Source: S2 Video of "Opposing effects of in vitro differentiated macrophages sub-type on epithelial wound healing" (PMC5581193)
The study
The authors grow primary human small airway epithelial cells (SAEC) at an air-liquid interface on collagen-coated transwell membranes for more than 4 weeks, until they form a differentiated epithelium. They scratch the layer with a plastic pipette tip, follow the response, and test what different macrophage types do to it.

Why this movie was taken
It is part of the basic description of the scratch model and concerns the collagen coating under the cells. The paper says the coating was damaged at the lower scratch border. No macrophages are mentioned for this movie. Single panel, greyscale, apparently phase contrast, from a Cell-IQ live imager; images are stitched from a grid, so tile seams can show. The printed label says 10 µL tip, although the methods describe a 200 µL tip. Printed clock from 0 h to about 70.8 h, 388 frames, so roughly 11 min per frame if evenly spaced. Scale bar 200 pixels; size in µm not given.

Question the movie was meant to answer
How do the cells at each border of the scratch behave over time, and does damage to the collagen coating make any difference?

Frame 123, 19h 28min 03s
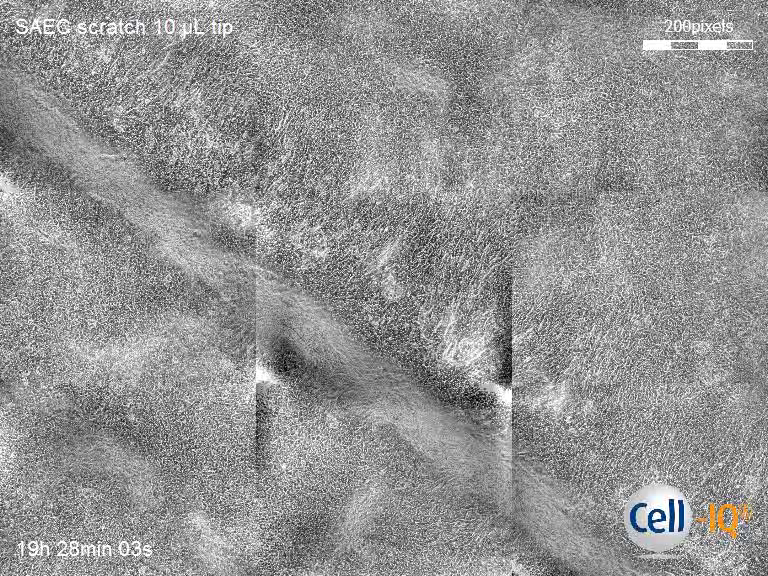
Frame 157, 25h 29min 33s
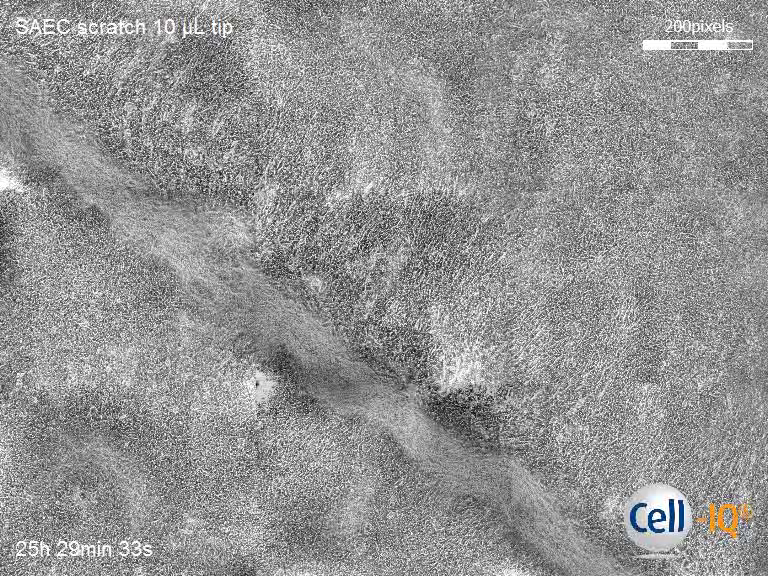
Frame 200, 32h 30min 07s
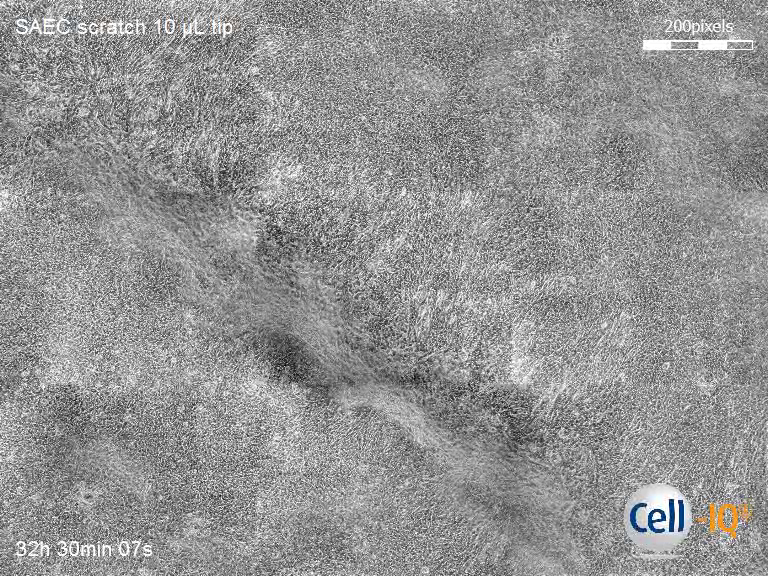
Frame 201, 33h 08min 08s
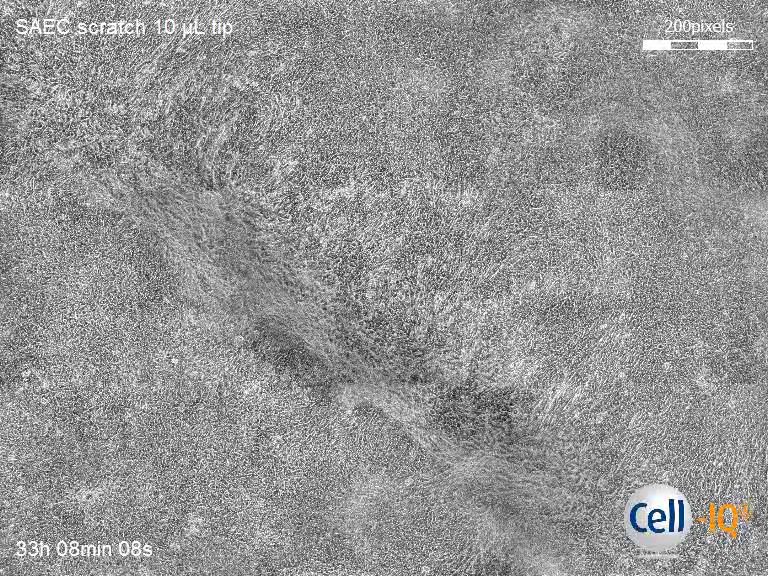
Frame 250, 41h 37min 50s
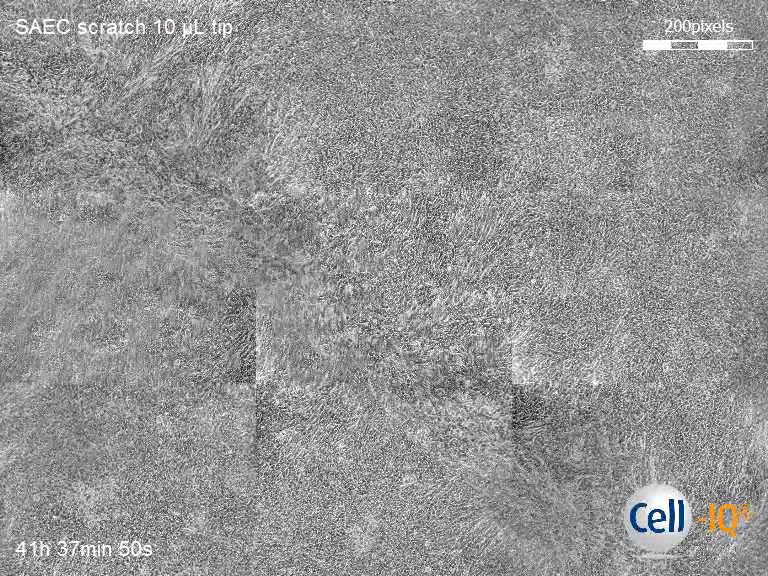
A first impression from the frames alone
The lower sheet aligns toward the wound while the strip still separates the two sheets, suggesting force is transmitted through loose matrix before cells meet. Seen: the lower border is nearly immobile for about 19 h. From about 24 h, while the strip is still a continuous band (until about 34 h), lower tissue begins to show streaks pointing into the wound. It then shifts by about a twentieth of the original gap, and the shift fades with distance behind the edge. Over the same period the strip gains wavy lines, pinches and slides lengthwise. Known: cells can sense each other mechanically through deformable fibrous collagen. Inference: upper cells may pull the loosened coating and stretch the lower cells through it, so the late lower response could be passive pulling and not recovered migration. A slow crawl, thin unseen bridging cells, or a diffusible signal are alternatives.

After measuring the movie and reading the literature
Stalled wound edge creeps and aligns before closure
In one movie, the cell sheet on the side of a scratch where the collagen coating was damaged creeps slightly forward within about 9 hours and later, along half of its length, lines up toward the wound before the gap closes; nothing measured shows that the opposite sheet pulls it across.

No test of cause was possible: this is one damaged border in one unlabelled movie, and nothing was cut, blocked or stained.

The scratch leaves two very different edges. The upper sheet crosses bare, granular membrane and by about 17 h reaches a smooth strip along the lower border. The authors attribute the stalled lower border to damaged collagen and say that the response there was impaired until closure was almost complete.

The first reader's streaks are there. Behind the lower border, texture changes from no preferred direction to a weak preference for pointing into the wound, with a changepoint at about 22 h while the strip is still continuous; it is lost at about 33 h. The effect is about a quarter of that in the upper sheet and is clear in only 2 of 4 border segments.

The shift is also there, with a different time course. With each image tile referenced to its own far tissue, the edge moves 2.6 px in one tile and 7.9 px in the other, 2-5% of the opening, fading to nothing about 100 px back. By about 9 h the edge is forward in 7 of 7 measurable segments, well before the upper sheet reaches the strip. In the reader's favour, 59-69% of the shift comes after about 19 h, and one tile is flat in between.

Spatial order also weighs against pulling. In the 4 segments where both can be tracked, the edge is ahead of the adjoining lower strip in 4 of 4 at three times up to frame 181. A test with motion injected toward the upper sheet recovered 68-90% of it there, so a strip leading the edge should have been seen. This is not exclusion: with the worst-case correction the count is 3 of 4, it is 3 of 4 at frame 241, and motion the other way was not recovered, so I make no claim about the upper strip.

The other movie is the useful comparison. In S1, the left border shows similar alignment while the gap is open and a similar creep, 4.4 against 3.9 px in matching rows. Cells fixed at 6 h in Fig 2A are elongated toward a free edge. Alignment and stretch need no help from across the wound.

The simplest reading, inferred and not shown, is a delayed ordinary edge response on poor substrate. Early relaxation, thin cells on the strip, the authors' soluble signal, or some added tension after 17 h remain possible. Pulling through matrix is established for endothelial cells on soft fibres, a different setting. The late recovery is already in the paper.

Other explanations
Probabilities are not exclusive.

Upper sheet pulls the lower sheet through loosened coating: about 10% as a contributor. For: alignment about 5 h after the upper sheet reaches the strip; larger late shift; fading with distance; segment 460 at frame 241. Against: early shift before arrival; edge ahead of the strip in 4 of 4 segments to frame 181; similar response in S1 without a strip.

Thin unseen cells bridge or cover the strip: about 20% that this matters. For: wavy moving lines from about 17 h, falling static fraction 0.45, 0.32, 0.27. Against: no label, cannot be resolved.

Soluble or other proximity signal (the paper's suggestion): about 20% as a contributor. For: alignment and most of the shift after approach. Against: S1 alignment with an open gap; no test.

Elastic relaxation of the cut sheet, or focus change, for the early part: about 20%. For: small, and flat from frame 61 to 121 in tile (0,1). Against: graded with distance, 7 of 7 segments in one direction, resumes later.

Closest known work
PMC5581193 (source, passages opened), nearest: same movie, impaired lower border and recovery as sheets approach; no measurement, and a soluble mediator is proposed. Left as new: only the size and timing of a small creep and weak alignment in one border.
PMC4309897 (passages opened): keratinocyte sheets close gaps lacking matrix slowly, then fast, as suspended contractile sheets; same in closure over poor substrate, differs in small circular gaps and no pull between sheets through matrix.
PMC10797481 (passages opened): endothelial cells displace deformable fibres and neighbours extend toward each other before contact; this is the proposed mechanism, in single cells on soft suspended fibres.
PMC5331102, PMC9280074 (abstracts in search only): models of force transmission in fibre networks.
PMC11717197 (abstract only): epithelial clusters on aligned collagen transmit force through matrix.
PMC12731330 (abstract only): scratch assays damage matrix.

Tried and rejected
Withdrawn: 'the strip is narrowed from both sides, its upper part moving down'. The injected-motion control shows that motion in that direction is not recovered. Short-lag integration with one global reference: tile jitter, replaced by within-tile references. Static-background removal before tracking: correlation about 0.3 and inconsistent drift (-5 then +0.8 px at -100..-70); no number used. Texture boundary of the smooth band as edge marker: moves backward by up to about 25 px in places while tissue texture moves forward, so it reports texture change. Direct match of frames 180-210 failed for lack of a reference. Fine local lead-lag of strip against edge not attempted; correlations too low, and 40 px templates overlap between edge and strip. Frames beyond about 260 unused: focus and stitching unstable.

